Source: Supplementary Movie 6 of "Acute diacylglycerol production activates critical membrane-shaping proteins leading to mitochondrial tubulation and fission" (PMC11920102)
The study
The authors change the lipids of the outer mitochondrial membrane (OMM) in living cells. Rapamycin links an FKBP-tagged enzyme to an FRB anchor on the OMM; the enzyme, BcPI-PLC3A, converts phosphatidylinositol to diacylglycerol (DAG). They ask how this affects mitochondria and membrane-shaping proteins.

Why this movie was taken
It follows endophilin B1 (EndoB1), a BAR-domain protein, in live HEK293A cells that also over-express mCherry-Drp1 K38A, a GTPase-deficient, dominant-negative mutant of the fission protein Drp1 (channel not shown). Four confocal panels show the same field: top left, the enzyme emiRFP670-FKBP-BcPI-PLC3A (gray); top right, the OMM anchor OMM-FRB-mRFP, marking mitochondria (magenta); bottom left, EndoB1-mEGFP (green); bottom right, overlay of OMM-FRB and EndoB1. Rapamycin (100 nM) is present; the label reads 0–10 min. 41 frames, 15 s apart, shown at 7 frames/s. Scale bar 10 µm.

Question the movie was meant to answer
When the enzyme is recruited with rapamycin in cells with impaired Drp1, do the distribution of EndoB1 and the shape of the mitochondria change, and if so how, where and when?

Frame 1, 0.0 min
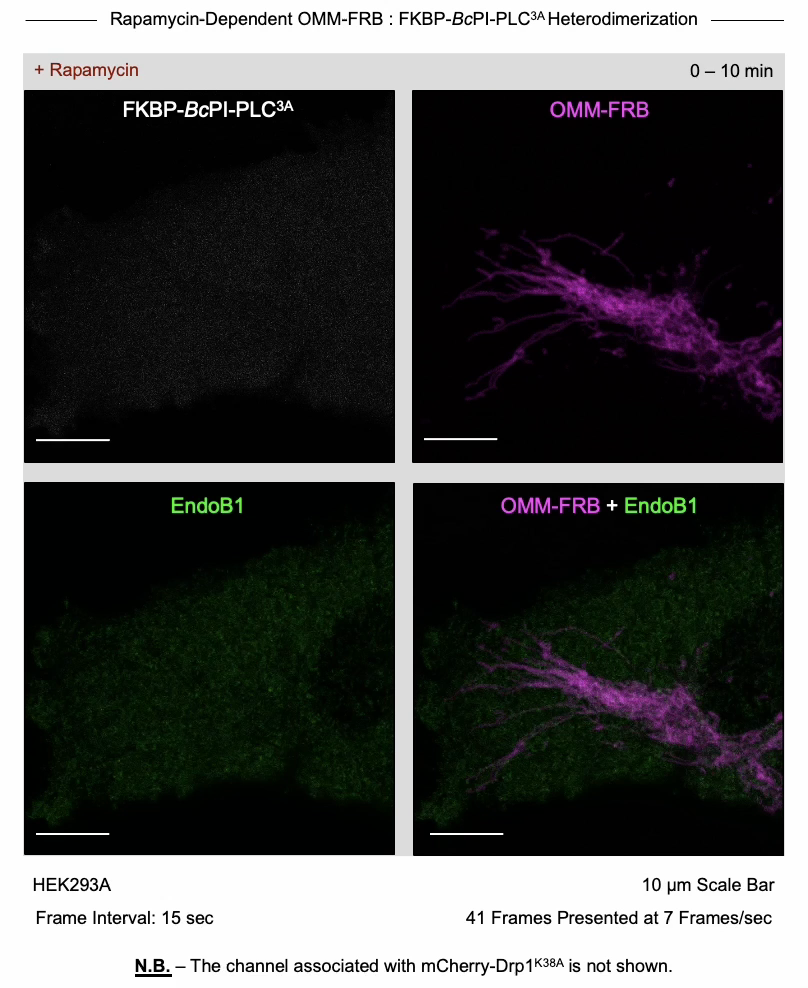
The cell holds its fission machinery in check while the enzyme that will edit its mitochondrial lipids still floats free. Mitochondria normally balance fusion against fission, in which Drp1 assembles around the tubule and uses GTP hydrolysis to constrict it. GTPase-deficient Drp1 K38A blocks that step, and OMM-FRB accordingly marks long, thin tubules, gathered into a dense bundle beside the nucleus and fanning out toward the periphery, with only a few short separate pieces. This elongated, clustered form is typical of Drp1-inhibited cells, though no control cell is shown here.

FKBP-BcPI-PLC3A is faint and even through the cell, with no mitochondrial pattern, so rapamycin has not yet visibly bridged it to the anchor. Once docked, it should cleave outer-membrane phosphatidylinositol, leaving DAG in the bilayer and releasing the inositol phosphate headgroup. DAG's small headgroup favours negative curvature and packing defects, which could alter how proteins insert into the membrane.

EndoB1 is a candidate responder: its crescent-shaped BAR dimer and amphipathic helices bind and bend membranes. It is now finely granular through the cytoplasm, sparse over the nucleus and not enriched along the tubules. The test is whether lipid conversion draws EndoB1 to mitochondria and reshapes them without normal Drp1 activity.

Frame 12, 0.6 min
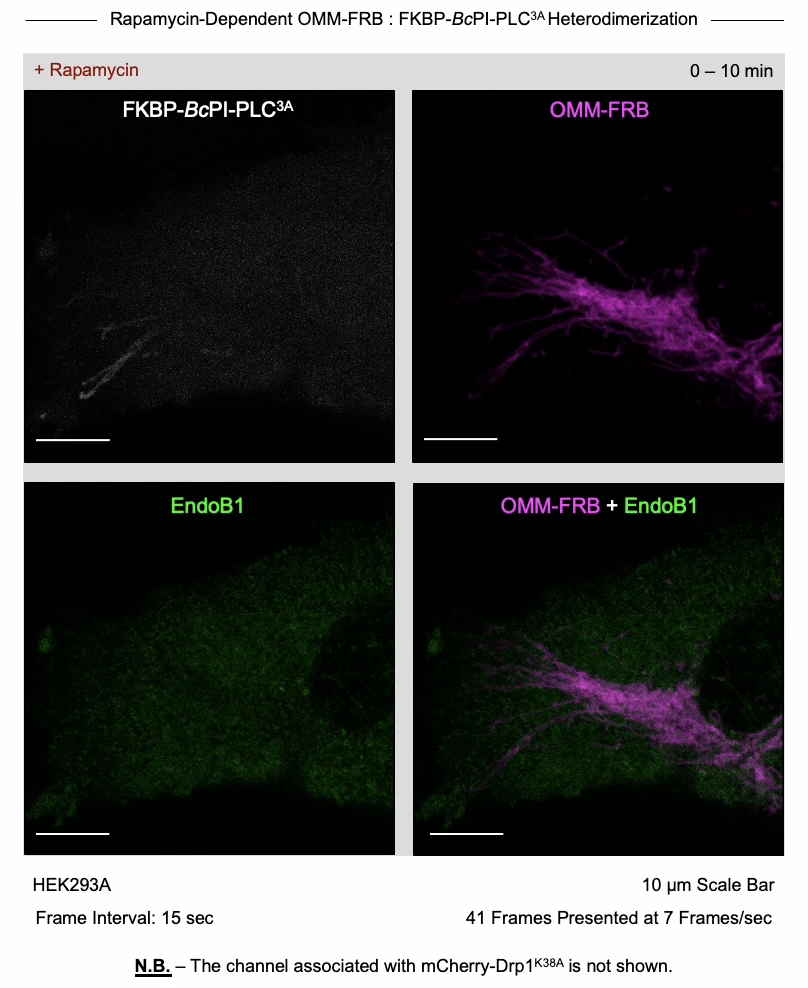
Rapamycin has begun to bridge enzyme to anchor, and the last frame of the interval catches docking in progress. FKBP-BcPI-PLC3A stays diffuse for most of the interval, then appears abruptly along a few long peripheral tubules on one side of the cell, matching tubules marked by OMM-FRB. A trace also appears on some mitochondria toward the opposite end of the cell, and the signal fades away in the same direction everywhere. The one-sided start may therefore come from line-by-line scanning, which could have recorded these mitochondria last, after docking had begun; rapamycin reaching this side first is the alternative.

The dense perinuclear bundle, which carries the most anchor, shows no clear enzyme signal yet, so anchor abundance alone does not set the order. Sparse tubules surrounded by cytosol can probably collect many enzyme molecules per anchor, whereas the bundle must share a limited local supply. The new pattern cannot be a focus effect alone, since the enzyme had no mitochondrial pattern before.

EndoB1 remains granular and cytoplasmic, with no enrichment on the enzyme-bearing tubules, which stay long and thin. Its dark nuclear area looks sharper, probably a slight focal shift. Enzyme docking therefore precedes any visible EndoB1 or shape response; DAG itself is not reported here.

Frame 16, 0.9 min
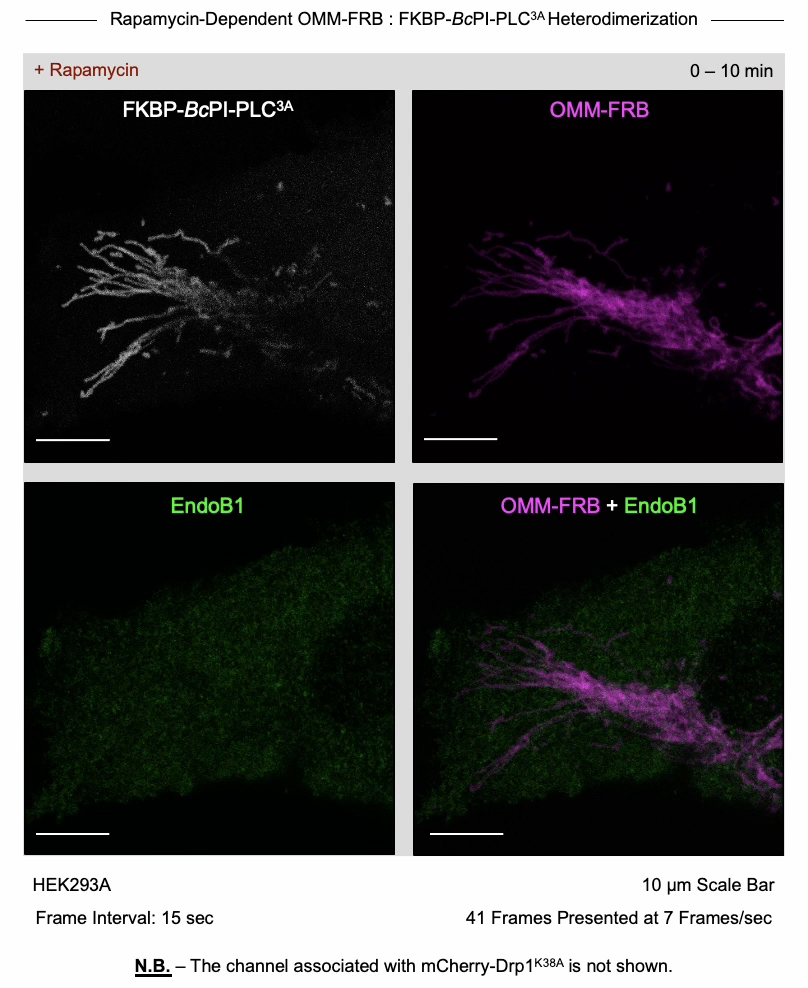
Enzyme capture sweeps through the mitochondrial network within about 15 s and draws down the cytosolic pool. FKBP-BcPI-PLC3A now coats nearly all the fanned-out peripheral tubules, and the haze between them has dimmed, as expected if soluble enzyme is moving onto OMM-FRB. Its signal fades along the bundle toward the nucleus, although the anchor is dense there. Isolated short mitochondria elsewhere in the cell, including beyond the bundle, have also acquired enzyme. This strengthens the limited-supply idea: exposed mitochondria draw from surrounding cytosol, while the bundle's outer anchors probably capture enzyme before it reaches the core. Because the whole fan filled within a single 15 s step, either scan order or slightly uneven rapamycin arrival could explain why one side appeared first.

EndoB1 stays granular and cytoplasmic, with no tracks along even the most heavily loaded tubules, which remain long and smooth. Enzyme docking is therefore not immediately enough to redistribute EndoB1; if DAG matters, it may need to accumulate first.

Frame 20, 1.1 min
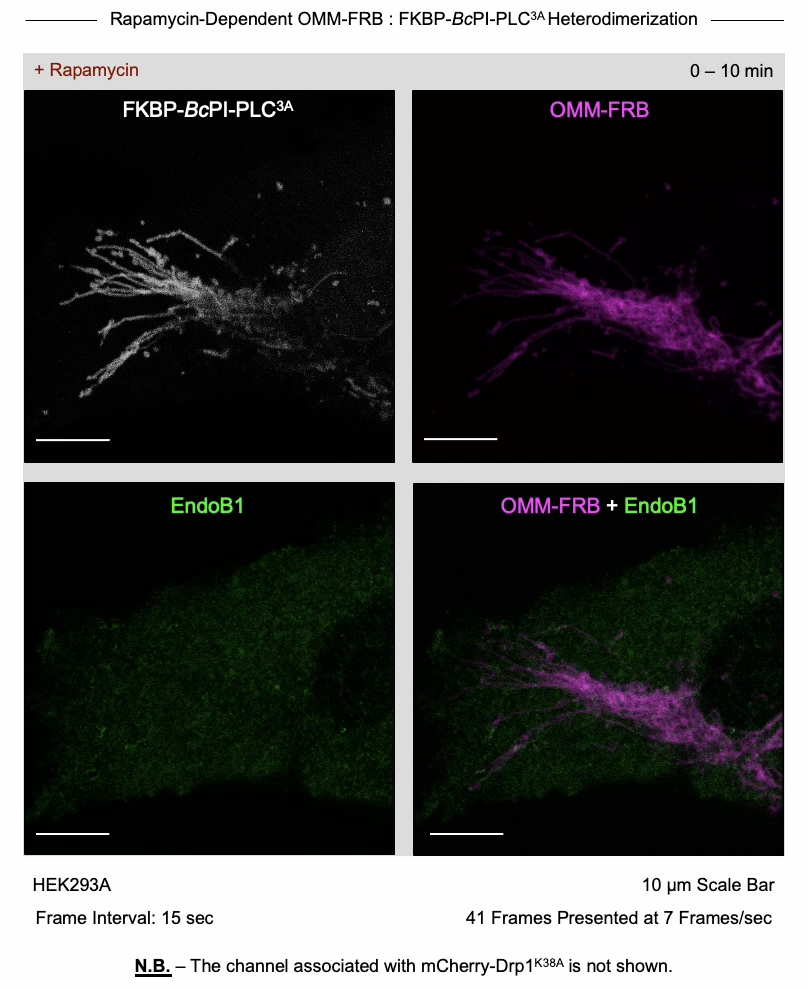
Enzyme docking now spreads inward, from the peripheral fan into the perinuclear bundle. FKBP-BcPI-PLC3A brightens on tubules that were already loaded and reaches further along the dense core, where individual strands begin to show, while thin tubules and small mitochondria around the nucleus gain signal. The bundle's core still holds less enzyme than the fan despite its abundant OMM-FRB. This inward, delayed filling fits capture of a limited soluble pool by the outer anchors first. The cytosol around the fan is now almost cleared, but a faint haze persists near and over the nucleus, probably including nuclear enzyme that must leave through pores before it can dock.

EndoB1 remains mostly granular and cytoplasmic, though a few slightly brighter specks appear near the peripheral tubules, one apparently on a heavily loaded strand. They are too few and faint to count as recruitment yet, but they are worth following. The tubules remain long, with no clear change in shape.

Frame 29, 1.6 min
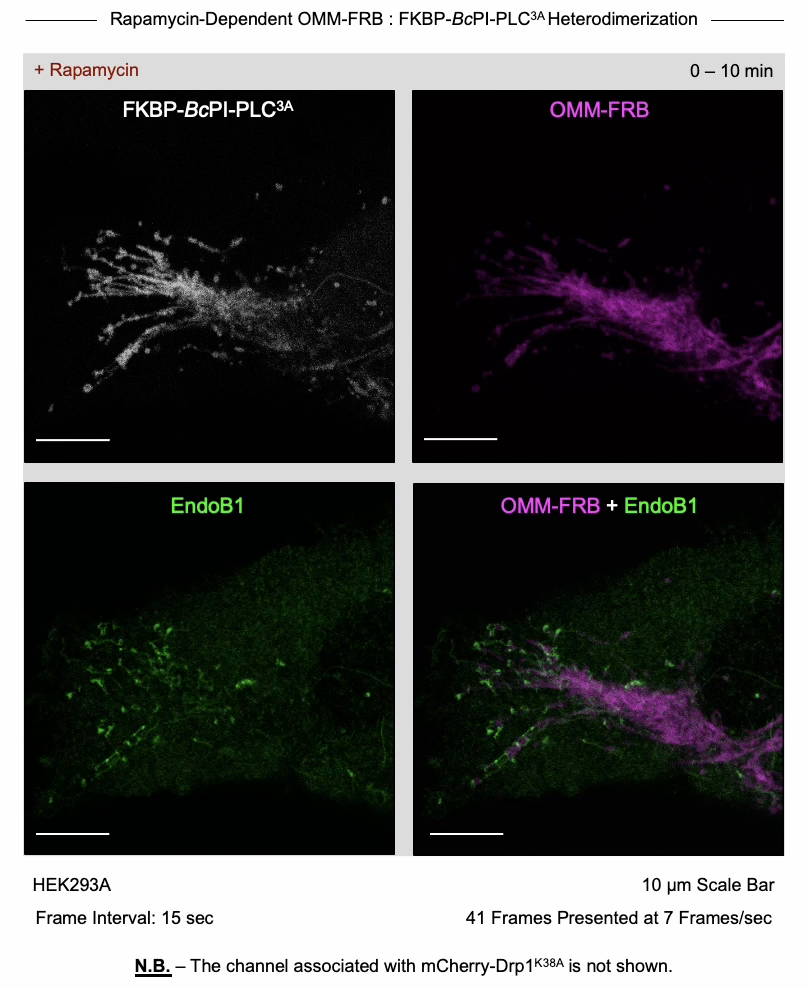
EndoB1 now leaves the cytosol for mitochondria, about half a minute after the enzyme coated the peripheral fan. Bright EndoB1 foci and short streaks appear first on the distal tubules, then multiply within 15 s. They form a broken row along the lower strand, and EndoB1 also faintly marks a thin enzyme-bearing tubule crossing the nuclear area. The earlier specks were therefore probably the first recruitment. The bundle core, rich in anchor but late to receive enzyme, remains largely without EndoB1, so recruitment follows enzyme loading rather than OMM-FRB. The lag fits DAG having to accumulate before packing defects admit EndoB1's amphipathic helices. Its patchiness suggests cooperative BAR-domain assembly, though neither step is seen directly.

Mitochondrial shape changes almost simultaneously: smooth peripheral tubules become beaded and shorter, the long strand above the fan breaks into pieces, and a rounded body sits apart at the lower strand's tip. This occurs despite Drp1 K38A, but true fission is not proven, since thin connections could be unresolved or out of focus. Whether EndoB1 drives the reshaping or senses it remains open.

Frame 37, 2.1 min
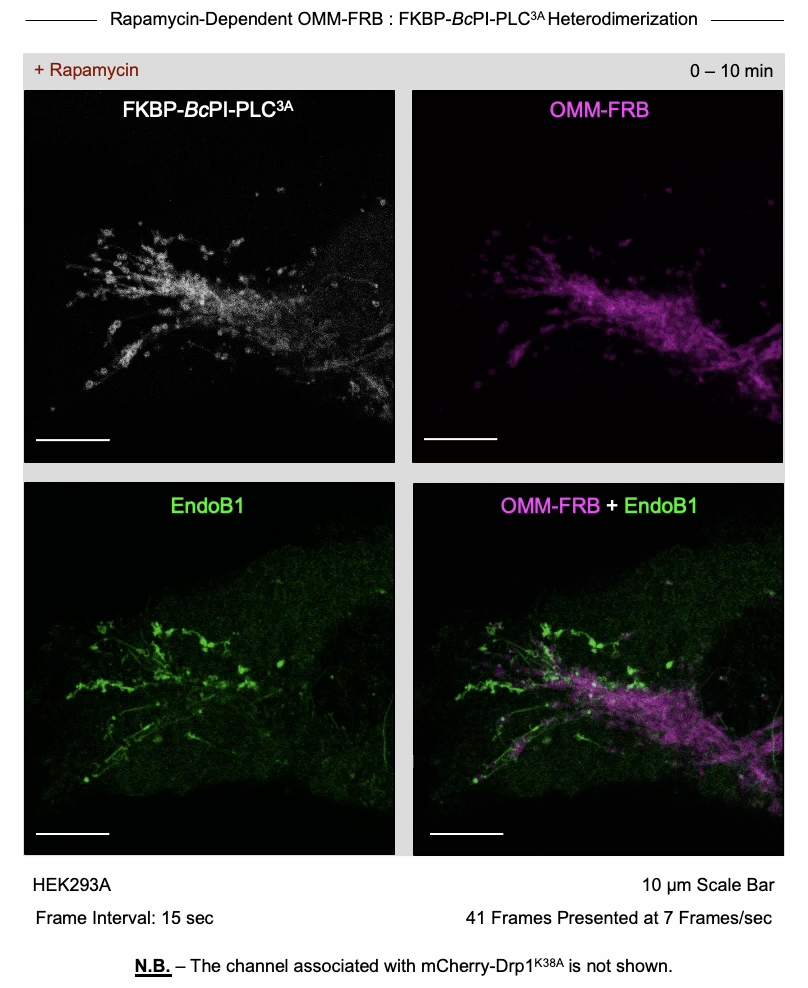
EndoB1 now consolidates on the enzyme-loaded peripheral mitochondria while these collapse from tubules into spheres. Its scattered foci become brighter, knobbly strings and fine threads as the cytosolic haze dims, so the soluble pool is probably being drawn into growing assemblies. The bundle core, with less enzyme, remains almost free of EndoB1.

FKBP-BcPI-PLC3A outlines many mitochondria as small rings, as expected for an outer-membrane coat around a rounded body. EndoB1 does not coat these bodies evenly: much of it lies beside or between them, and along the lower strand it forms a thin line running through the beads where OMM-FRB is weak. EndoB1 therefore probably coats narrow membrane necks or tubules, whose high positive curvature suits its BAR domain, though these could also be non-mitochondrial membranes.

Such threads would mean that some of the apparent fragments are still joined, making beading without scission a plausible alternative to fission under Drp1 K38A. Rounding and EndoB1 assembly advance together, so cause and effect remain unresolved.

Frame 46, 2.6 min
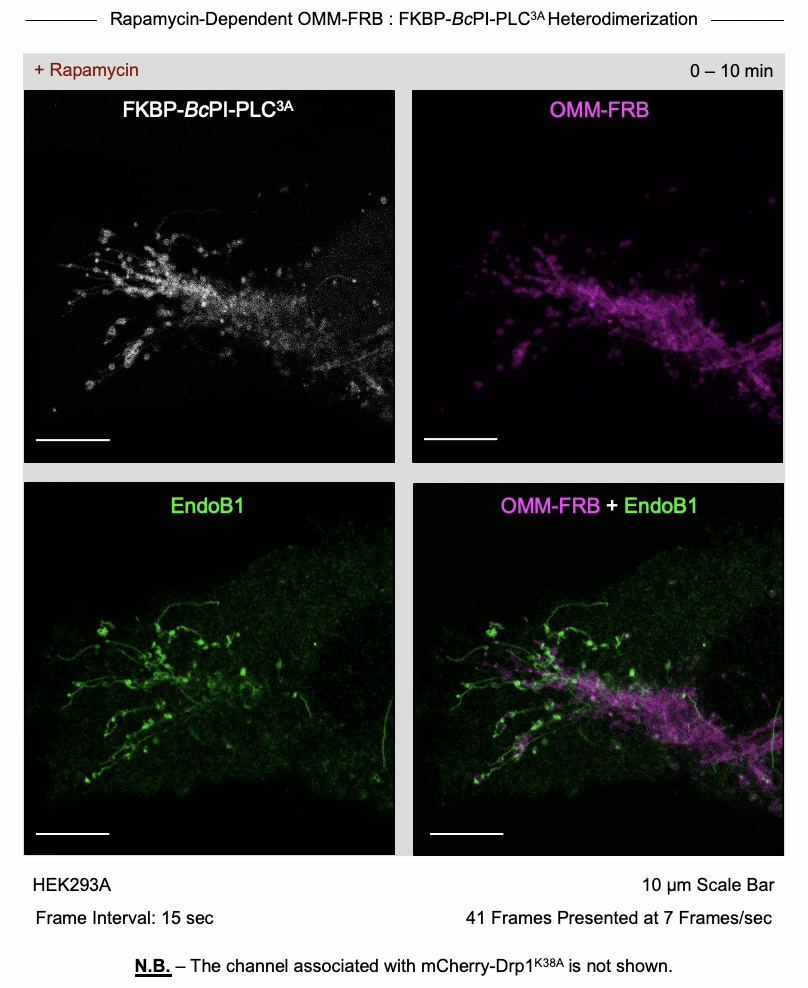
EndoB1-coated membrane now draws out into long, thin tubules, and the knobbly strings on the peripheral mitochondria give way to smoother threads. Most of the change comes in the last two 15 s steps. By the end, one curved thread roughly 10 µm long arches from the fan into cytosol where OMM-FRB is barely detectable, and others extend distally and beside the nucleus.

FKBP-BcPI-PLC3A faintly traces the same arch. Because the enzyme docks on the OMM anchor, this favours outer-membrane-derived tubules over unrelated membranes, the alternative left open earlier. Weak anchor signal is expected from so little membrane. BAR-domain scaffolding probably stabilises these cylinders. Microtubule motors could pull them out this fast, but an existing thread swinging into focus is also possible.

The mitochondrial bodies remain beaded and rounded, so tubulation accompanies rounding rather than restoring the original network. EndoB1 also begins to appear faintly in the enzyme-poor bundle, as the cytosolic pool dims further.

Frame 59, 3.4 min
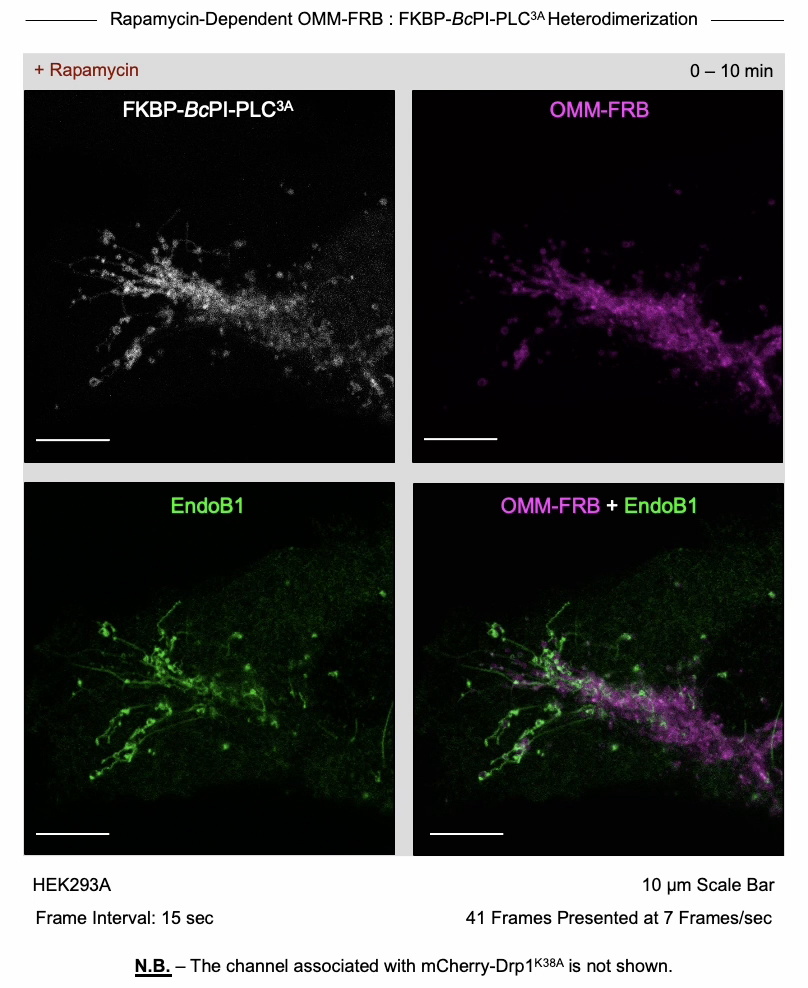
EndoB1 recruitment now moves inward along the route the enzyme took, while the thin tubules prove dynamic, some shortening as others lengthen. By the end of the interval EndoB1 marks distinct strands and foci in the outer part of the bundle. Small isolated mitochondria around the nucleus also gain EndoB1 spots. The deep bundle remains nearly free of EndoB1, so its delay still follows late enzyme loading, as expected if local DAG must build up first.

The long arched tubule shortens over successive frames and ends as a short, straighter process, with its enzyme trace shrinking too. Membrane tension probably pulls it back once motor attachment or scaffolding fails, though part of it may have left the focal plane. In the same period a fainter EndoB1 thread, short at first, comes to reach more than 10 µm from the fan toward the cell edge, and another persists at the nuclear edge. Tubules a few micrometres apart therefore behave independently, which argues against one cell-wide change in tension.

Peripheral mitochondria round further into enzyme-lined rings, and EndoB1 now partly encircles some OMM-FRB bodies as well as linking them. Rounding reaches the bundle too: its straight strands beside the nucleus become shorter and knobbly, with little EndoB1 there. Extensive EndoB1 assembly may therefore not be needed for reshaping.

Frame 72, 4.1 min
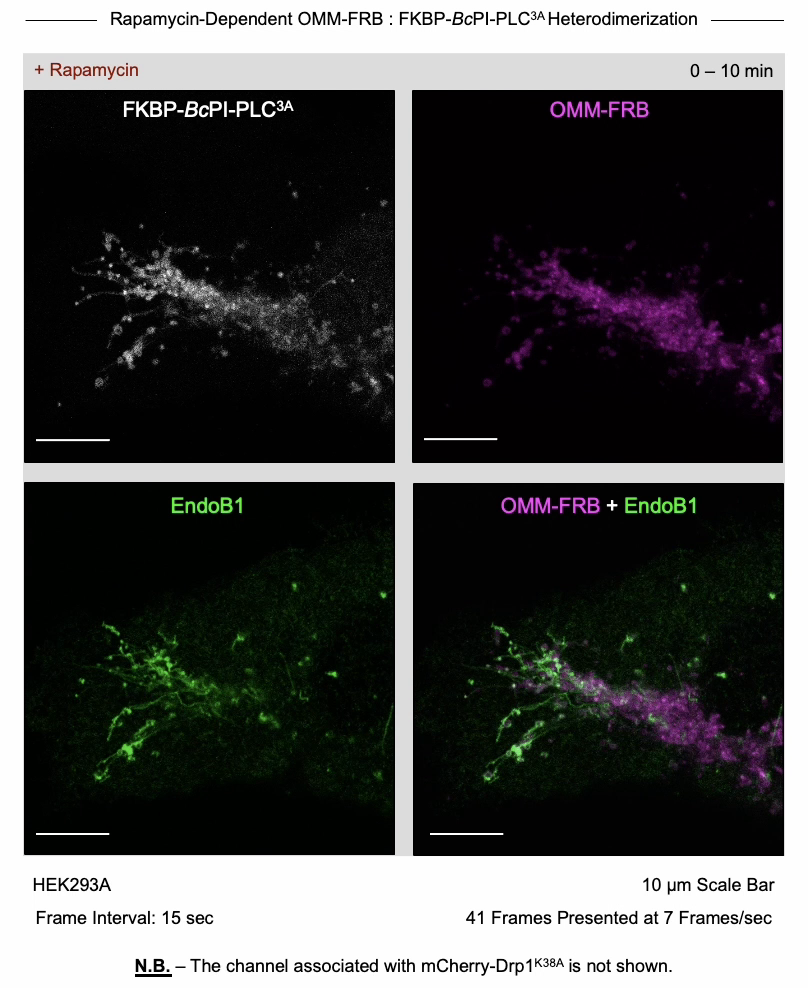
The peripheral network now pulls in towards the bundle, with EndoB1 threads shortening as the mitochondria finish rounding. The straight process left from the earlier arch shrinks stepwise to a stub, and the long, faint distal threads recede, leaving shorter processes and spots. The tip of the lower strand also shifts slightly inward, so retraction probably involves real tension rather than only threads leaving focus. Loss of motor pulling or membrane flowing back into rounded bodies could explain it.

EndoB1 stays assembled through this: the lower strands keep their coats and fine parallel threads, and a mesh thickens over the outer bundle. A thin curved thread also appears beside the nucleus, so new tubules can still form, or drift into focus, while others retract.

FKBP-BcPI-PLC3A now marks clustered small rings at the fan's base, and the bundle near the nucleus looks increasingly granular in OMM-FRB. Its deep part still carries little EndoB1, again separating rounding from heavy EndoB1 assembly.

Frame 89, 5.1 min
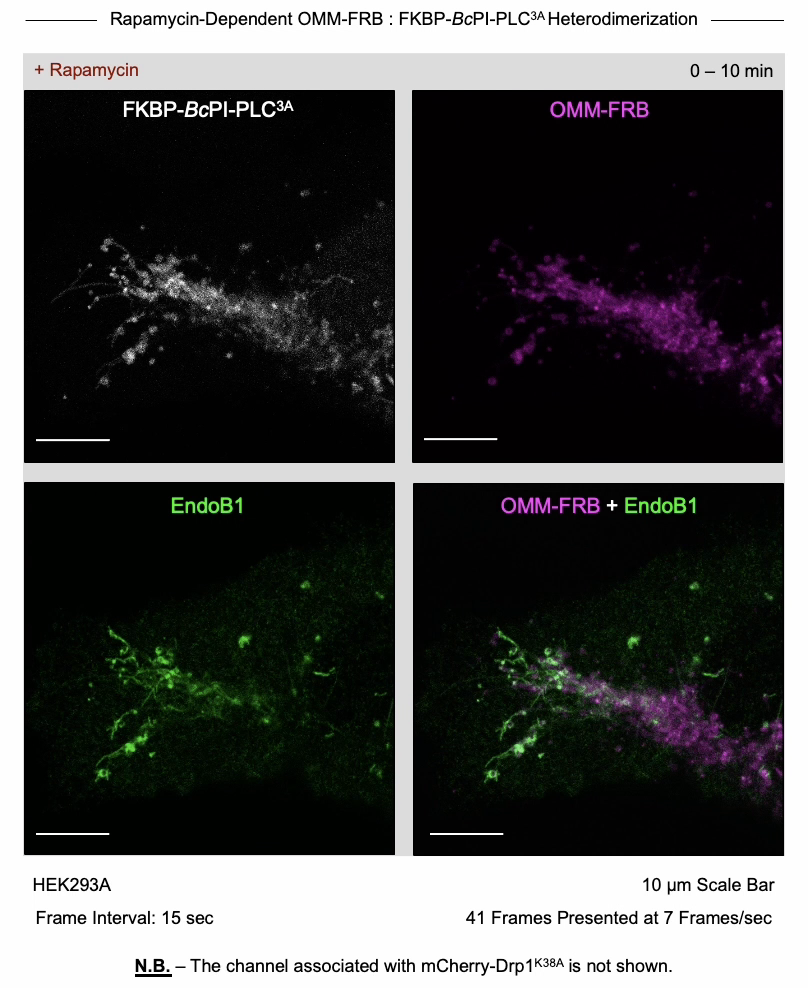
EndoB1 assemblies now condense onto rounded mitochondria, while thin membrane tubules continue to come and go. On the lower strands the parallel threads shorten and thicken into clumps overlapping OMM-FRB. EndoB1 encircles the terminal body, leaving short spurs. An isolated mitochondrion above the bundle gathers its EndoB1 into a compact, brighter patch, so these bodies probably pull in neighbouring coated tubules or recruit more protein.

Distal to the fan, FKBP-BcPI-PLC3A traces a fine curved process that becomes longer and clearer. EndoB1 is very faint there and OMM-FRB barely detectable. Outward extension therefore continues despite the earlier retraction, and a dense EndoB1 coat may not be needed to sustain it; motor pulling is plausible, though focus could contribute. Near the nucleus, a spot of EndoB1 spreads into a short process along an already enzyme-marked thread, suggesting that coating can follow tubule formation there.

The deep bundle remains granular and poor in EndoB1, so the response has not equalised across the network.

